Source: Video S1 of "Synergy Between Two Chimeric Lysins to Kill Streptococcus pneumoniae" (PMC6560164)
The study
The authors combine two engineered enzymes that cut different bonds in the pneumococcal cell wall, Cpl-711 (a lysozyme) and PL3 (an amidase), and test them on purified walls, planktonic cultures, biofilms and infected zebrafish.

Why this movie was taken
To watch bacteria directly under the microscope during treatment with both enzymes. It shows pneumococci alone; a companion movie uses a mixed culture with Staphylococcus aureus. Methods and supplement name the strain as P042 (non-encapsulated R6 lacking the autolysins LytA and LytC), but the Results text says R6. Exponential-phase cells were washed, resuspended in distilled water and air-dried on a slide; then 5 µl containing both enzymes, each at 10× MIC, was added. Single panel, no fluorescent marker described; Leica DM4000B, 100× oil objective, filmed with an iPhone 6S on the eyepiece. Recording began immediately after enzyme addition and plays in real time. No clock or scale bar is visible in the frames supplied; many frames are duplicates.

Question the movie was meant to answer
What, if anything, happens to the pneumococcal cells after the two enzymes are added together, and on what timescale?

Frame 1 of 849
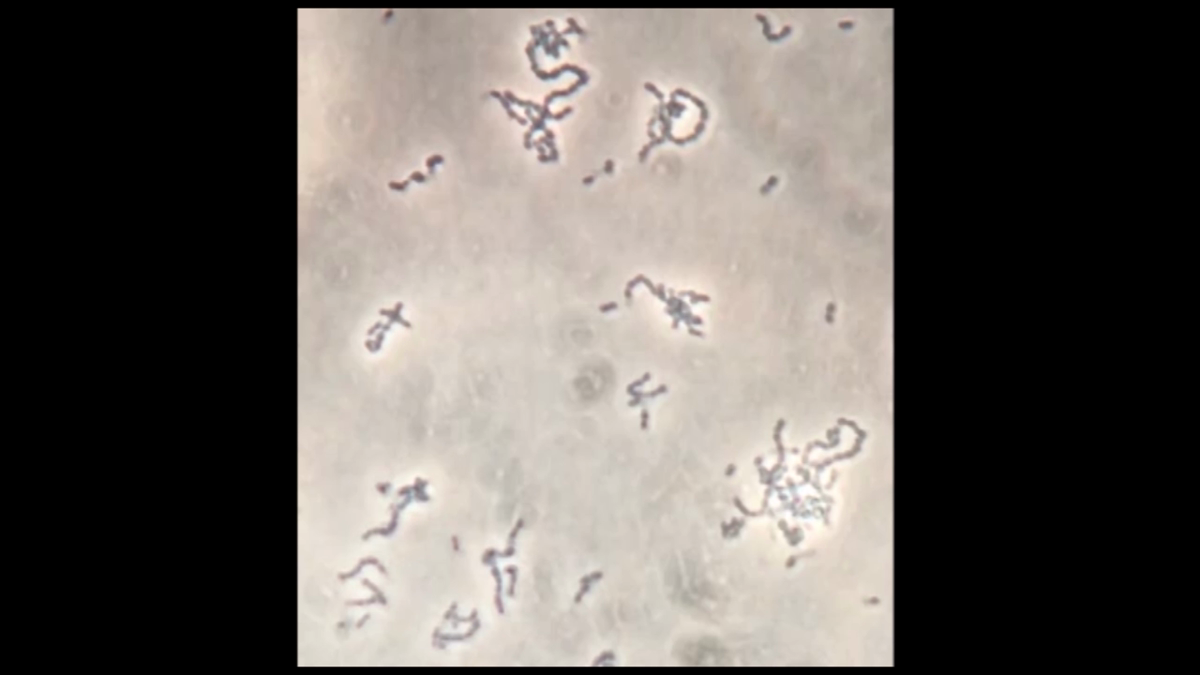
The pneumococci are still mostly intact at the start of recording: single pairs, short chains, long curved chains and tangles remain dark with bright haloes. That contrast, which looks like phase contrast, comes from dense cytoplasm, so dark cells have probably kept their contents.

Each cell is held together by a peptidoglycan wall, glycan strands cross-linked by short peptides, that resists turgor pressure. Teichoic acids in this wall carry phosphocholine, the known docking site for the choline-binding modules of both enzymes. Cpl-711 then cuts the glycan backbone, while PL3 cuts the peptide stems from it. Losing both kinds of bond should weaken the mesh until turgor ruptures the membrane. If the strain is P042, its missing LytA and LytC make self-digestion by these autolysins an unlikely cause of lysis. Chains mean daughters have stayed joined after division; in other work, autolysin loss can favour this, though LytB is the main separating enzyme.

Some cells already look pale, notably inside the large tangle and in a faint stub attached to a dark cell beside it. These may be early lysis, damage from water and drying, or overlapping haloes and defocus. The test is whether dark cells now fade in place, separate or persist.

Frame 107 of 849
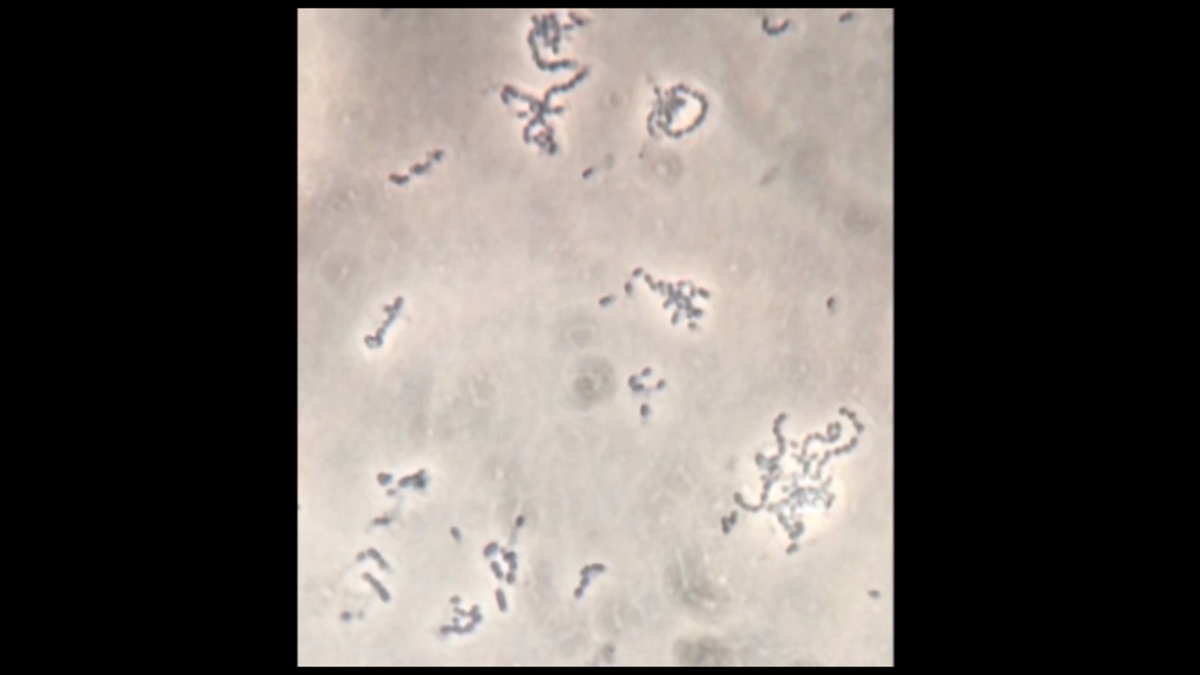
The pneumococci are now lysing one by one, answering the earlier test: dark cells fade where they lie. The first go within the opening second, at 30 frames per second: an isolated pair below and beyond the ring-shaped cluster pales to a faint ghost by about 0.7 s, consistent with dense cytoplasm escaping through a ruptured membrane while some envelope remains. The ring loses first one free tail, then the other. Late in the interval the right-hand body of a separated couple, dark and unchanged for about 3 seconds, fades within about 0.2 s while its partner stays dark. Sharp neighbours argue against defocus.

Lysis is asynchronous even among chain-mates, probably because cells differ in enzyme access, wall state or turgor, so each wall fails at its own moment. The small branched cluster at the left edge sheds two side branches in turn while its main axis stays dark, and chains at lower left break into short pieces. Some links were lost as cells lysed; cuts at septa and rounding of weakened walls may contribute.

Over these 3.5 seconds the dark cell area falls by only about 15%, so most cells still hold. Enzymatic wall failure fits best, but without an untreated field, damage from drying and rewetting is not excluded.

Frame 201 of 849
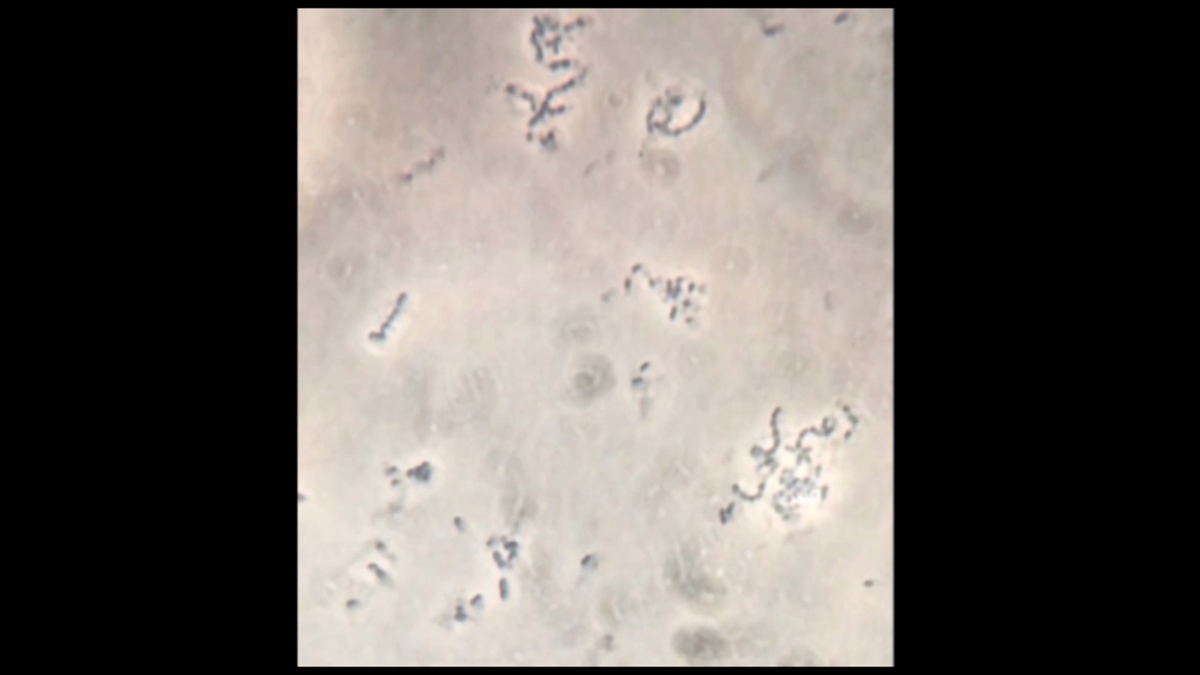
Lysis accelerates while still spreading cell by cell, and the pneumococci empty where they lie rather than detaching. Dark cell area falls by roughly a third in about 3 seconds (at 30 frames per second), after losing only about 15% in the preceding 3.5. Such a slow start would suit damage that must accumulate, although enzyme still spreading across the slide could look the same.

The short chain at upper left empties piece by piece, middle first, then the right end, then the left, leaving a pale strand with one dark spot. The separated cell left dark earlier in the upper centre pales like its partner. At lower centre, a four-cell chain is reduced within about a second to one dark remnant. A claw-shaped chain near the centre loses its right arm, its bend and the cell beneath it, leaving two dark cells that were not neighbours. Outlines left behind suggest that some envelope stays on the glass after the cytoplasm escapes.

Individual cells keep nearly constant contrast, then fade within about 0.2 to 0.7 seconds. This fits a threshold: both enzymes probably cut the wall progressively until turgor suddenly breaks the membrane.

The ring has opened into an arc and the large tangle has lost peripheral cells, yet much of both persists. Clumping may slow enzyme access, but it cannot explain everything, since a few isolated cells also remain dark. The movie cannot separate the two enzymes' contributions.

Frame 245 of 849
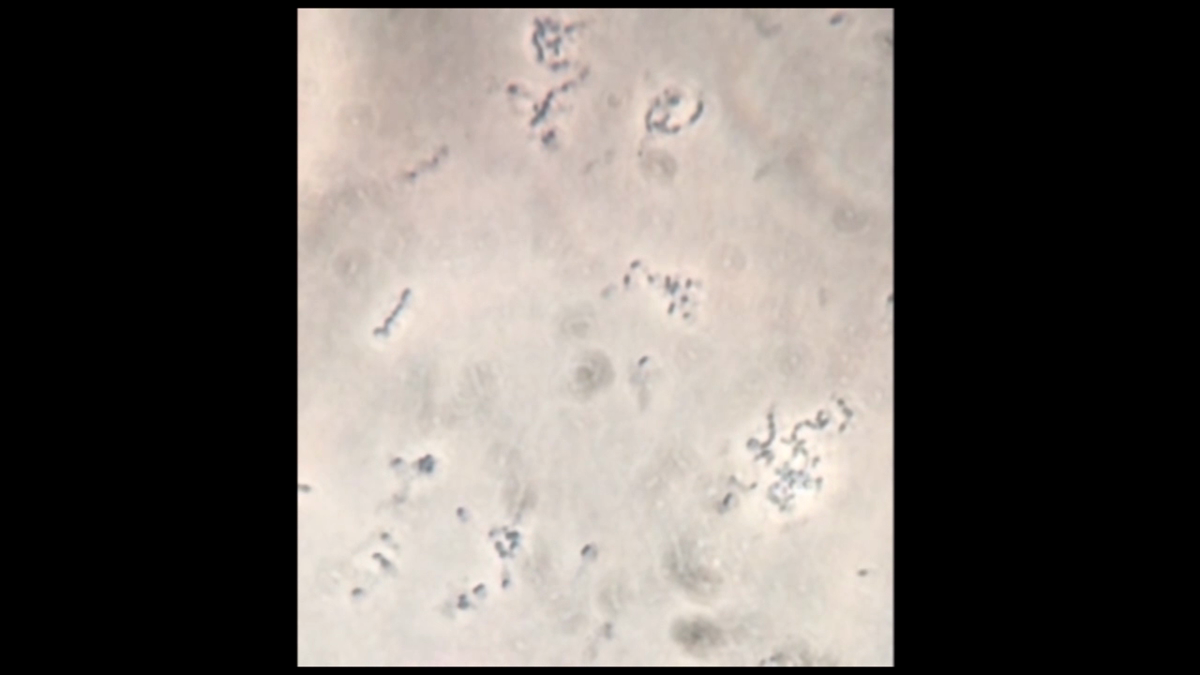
Lysis continues in the pneumococci, and it now reaches chains at the edge of the large tangle. The short curved chain on its lower-left side holds most of its contrast at first, then pales to fragments late in the interval, within roughly half a second at 30 frames per second; a darker group beside it persists. The tip of the tangle's upright chain also starts to fade. Near the centre, the claw-shaped chain is down to a pair of separate dark cells; the lower one empties to a ghost within about 0.3 seconds while the upper one stays dark.

The Y-shaped cluster has lost cells from its arms and base, the ring has gained gaps, and the short curved chain near the top right corner of the field loses its last dark cell. Several neighbours failing close together could reflect similar enzyme exposure and wall damage, but the order does not show a signal passing between cells.

The straight chain at left stays dark although it lies in the open. It is what remains of a branched cluster whose side branches have already emptied, so its cells outlast chain-mates that shared the same spot. This weakens crowding as the main reason for survival; differences in wall state or local enzyme access probably contribute.

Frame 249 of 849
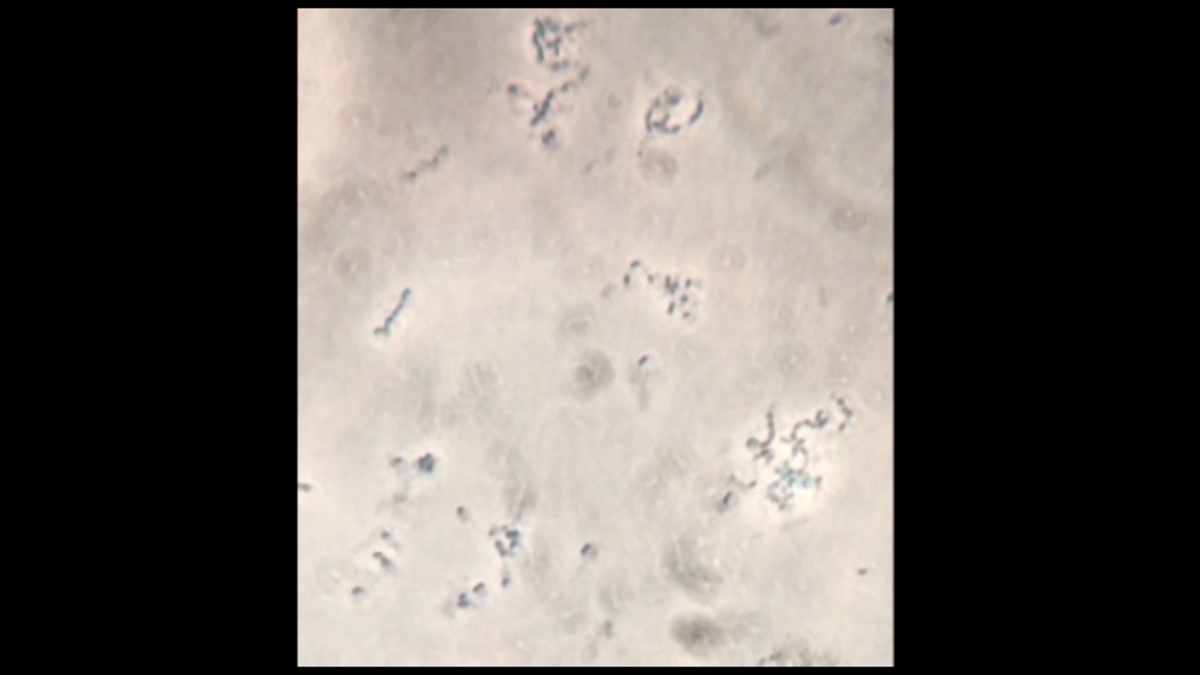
A small cell or pair of pneumococci on the right flank of the large tangle lyses in this brief interval. It is still dark at the start, weakens, and is almost gone by the end, while the cells just below it and the chain above keep their contrast. At 30 frames per second this takes about a tenth of a second, although duplicated frames blur the exact timing.

Such a sudden loss supports the threshold idea. The enzymes probably spend seconds cutting the wall while the cytoplasm stays enclosed. Once a weak spot gives way, turgor can rupture the membrane and expel dense contents almost at once. Detachment is less likely, since no displaced cell appears nearby, but it is not excluded because little or no ghost can be made out.

Elsewhere, the exposed straight chain, the ring and the half-emptied central pair do not visibly change, so rupture is fast for each cell but remains staggered across the population.

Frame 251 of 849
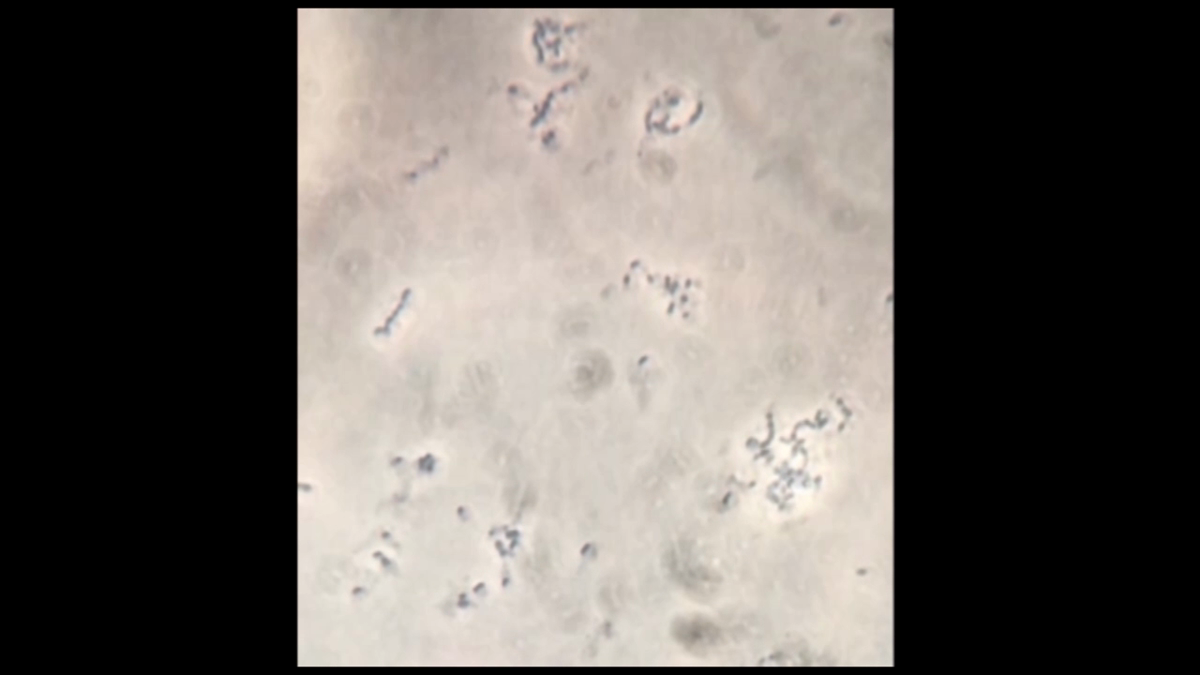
No further pneumococcus clearly lyses in this very brief interval, about 0.07 seconds at 30 frames per second. The exposed straight chain, the ring and the half-emptied central pair all keep their contrast, and the slight softening across the field is no larger than frame-to-frame flicker. The enzymes are probably still cutting walls, but damage below the rupture threshold would not show in this kind of image, so a dark cell is not necessarily an undamaged one.

The short chain at upper left keeps uneven contrast: the darker spot persists at its lower end, with paler stretches along the strand. It may be a cell that still holds part of its contents, or an envelope that collapsed more compactly than its neighbours. The straight chain nearby stays dark along its whole length, so these two chains still differ in how far lysis has gone.

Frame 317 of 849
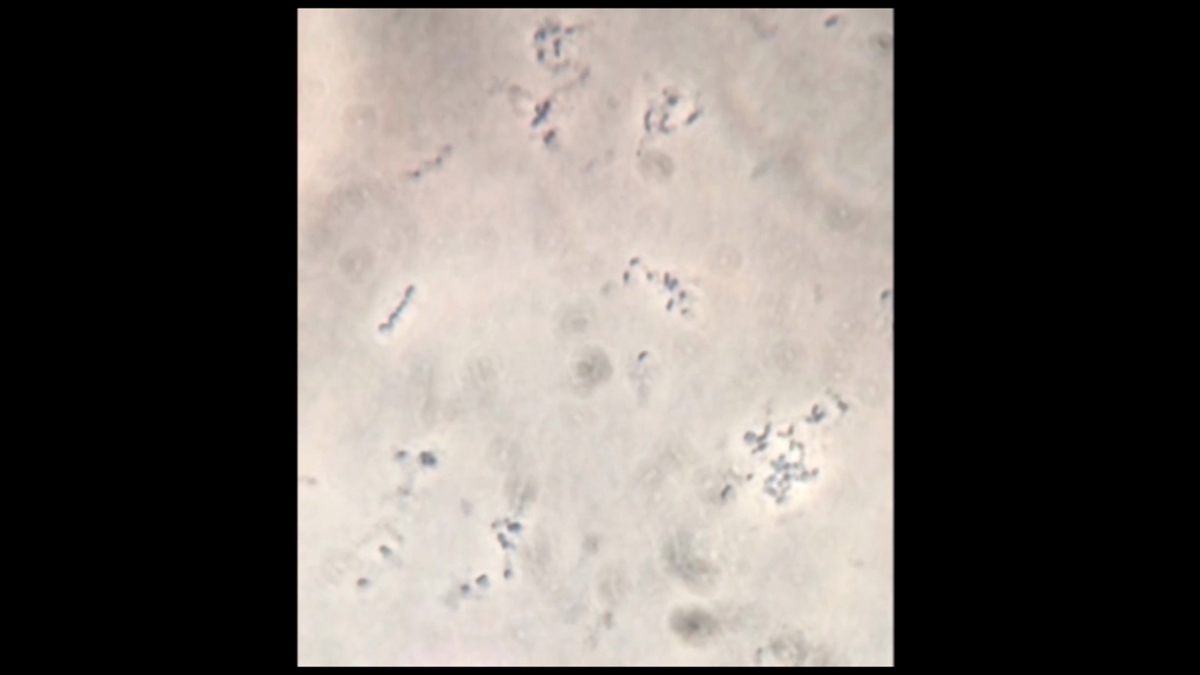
Lysis continues across the pneumococci, and both clustered and isolated cells rupture. The lone cell or pair below and to the right of the large tangle stays dark at first, then collapses to a faint ghost within about 0.4 seconds at 30 frames per second. In the tangle, the chain linking its core to the upper-right group loses its connecting cells, and soon afterwards the tip of the upright chain empties, leaving a pale strand above a dark base. Two isolated cells or pairs near the bottom lyse later. The Y-shaped cluster loses most of its left arm, and the ring is now discontinuous.

The ghosts still in line show that chains are being broken up mainly by cells emptying in place. Enough envelope probably remains to hold an outline after turgor and dense cytoplasm are lost.

The open straight chain and the survivor of the central pair remain dark. Similarly exposed cells therefore still fail at different times, which favours differences in wall damage or local enzyme dose over crowding alone.

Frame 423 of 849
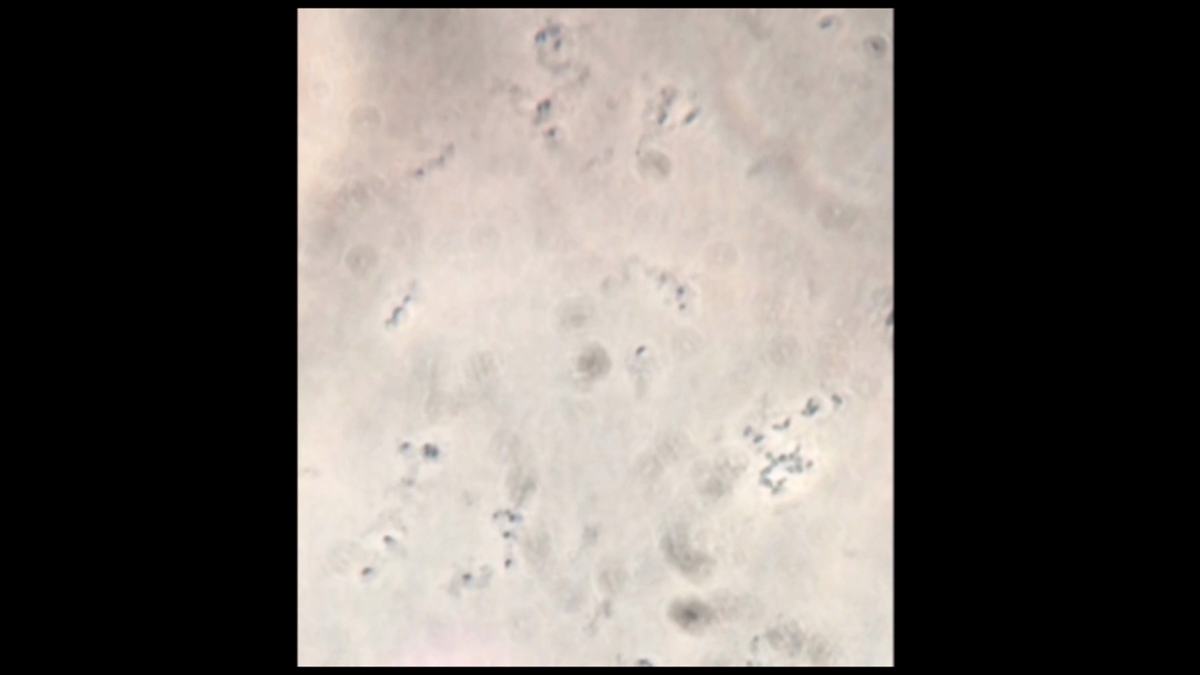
The exposed straight chain of pneumococci now starts to lyse along its axis, so its long survival was delay rather than full resistance. A link near its middle pales early, opening a gap, and late in the interval first its upper end and then its lower end pale, each within about half a second at 30 frames per second, leaving a darker middle. Each cell is its own pressurised compartment, so one can rupture while a joined neighbour holds. The ends may have failed through greater enzyme exposure, but the earlier gap in the middle shows that position alone does not set the order.

Elsewhere, the dark pair left of the large tangle empties early, followed by the left-hand cells of the cluster above centre and the left side of the ring. The tangle's upper-left group thins, and late on its core loses the chain reaching upward. Its core, the survivor of the central pair and two isolated lower-left cells stay dark. This persistence in both crowded and open places again suggests cell-to-cell differences in wall damage or local enzyme dose.

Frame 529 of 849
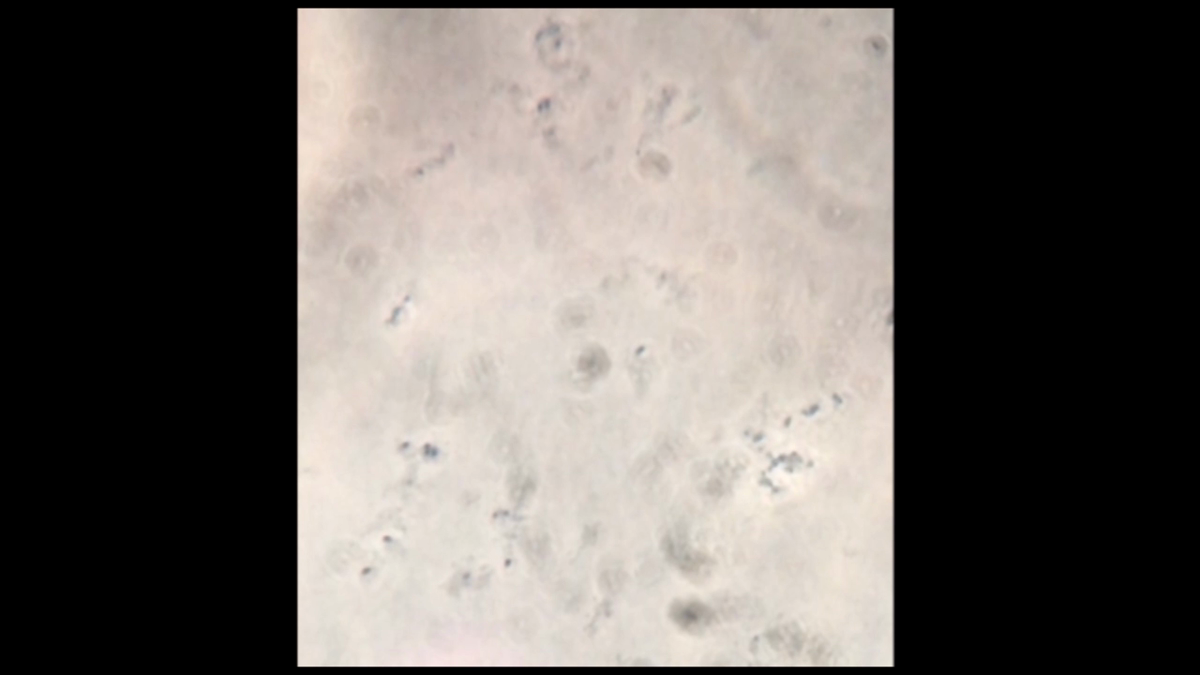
The large tangle's core, which has so far lost mainly its outlying cells and links, now thins from within, so crowding there delays lysis rather than preventing it. A short spur on its upper right pales about 2 seconds into the interval at 30 frames per second, a cell in its lower loop empties about a second later, and its left side thins to a gap. Nearby cells sit closer together; lysing neighbours may have released tension or left space, so some chain movement probably accompanies the emptying. The link between the core and the upper-right group shrinks to one dark cell, and that group narrows soon afterwards.

Above the central survivor, the arc loses its lower dark cell early and its upper one about 2 seconds later, leaving ghosts. These close neighbours again rupture independently. The isolated pair near the upper-right corner pales in the last second or so, and the right-hand pair of the ring-shaped cluster only near the end.

The central survivor, the two lower-left cells and part of the straight chain remain dark. They probably still have enough cross-linked wall to withstand turgor, though lower turgor or less enzyme could also explain their delay.

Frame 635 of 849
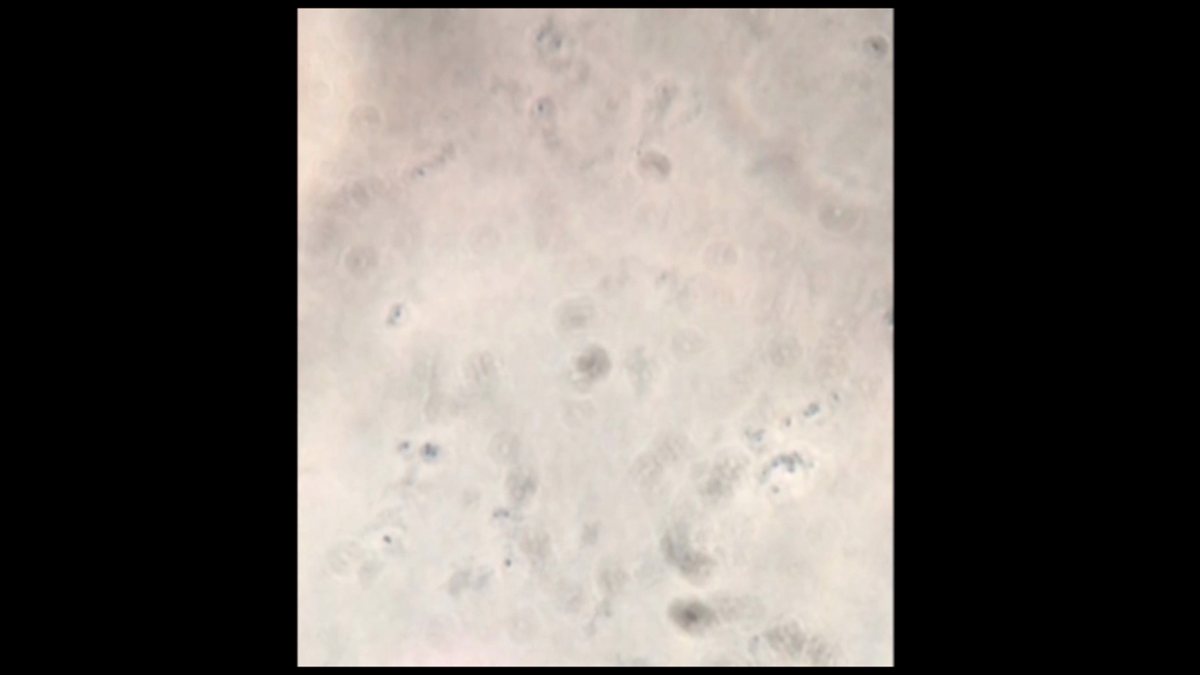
The longest-lasting pneumococci are now lysing too, so holding out this long was again delay rather than resistance. The survivor of the central pair stays dark at first, then empties within about half a second at 30 frames per second, leaving a ghost near its partner's. It lasted about 11 seconds longer, although both came from the same claw-shaped chain with only a cell or so between them, so cell-specific wall damage or enzyme dose seems to matter even at this scale.

Just before this, the outermost body of the tangle's upper-right group loses one of its two cells while the other stays dark. Soon after the survivor goes, the lower-left arm of the tangle's core collapses to one small dark remnant, while the upper arc of cells persists. In the middle of the Y-shaped cluster, one cell of the last dark couple empties while its neighbour remains as a small dark body. Of the two isolated lower-left cells, one vanishes late while the other holds.

The straight chain loses its separated upper cell and is down to a short dark piece. By about 21 seconds, assuming that frame rate, few dark cells remain, although softening focus also lowers their contrast; they have probably not yet reached the rupture threshold.

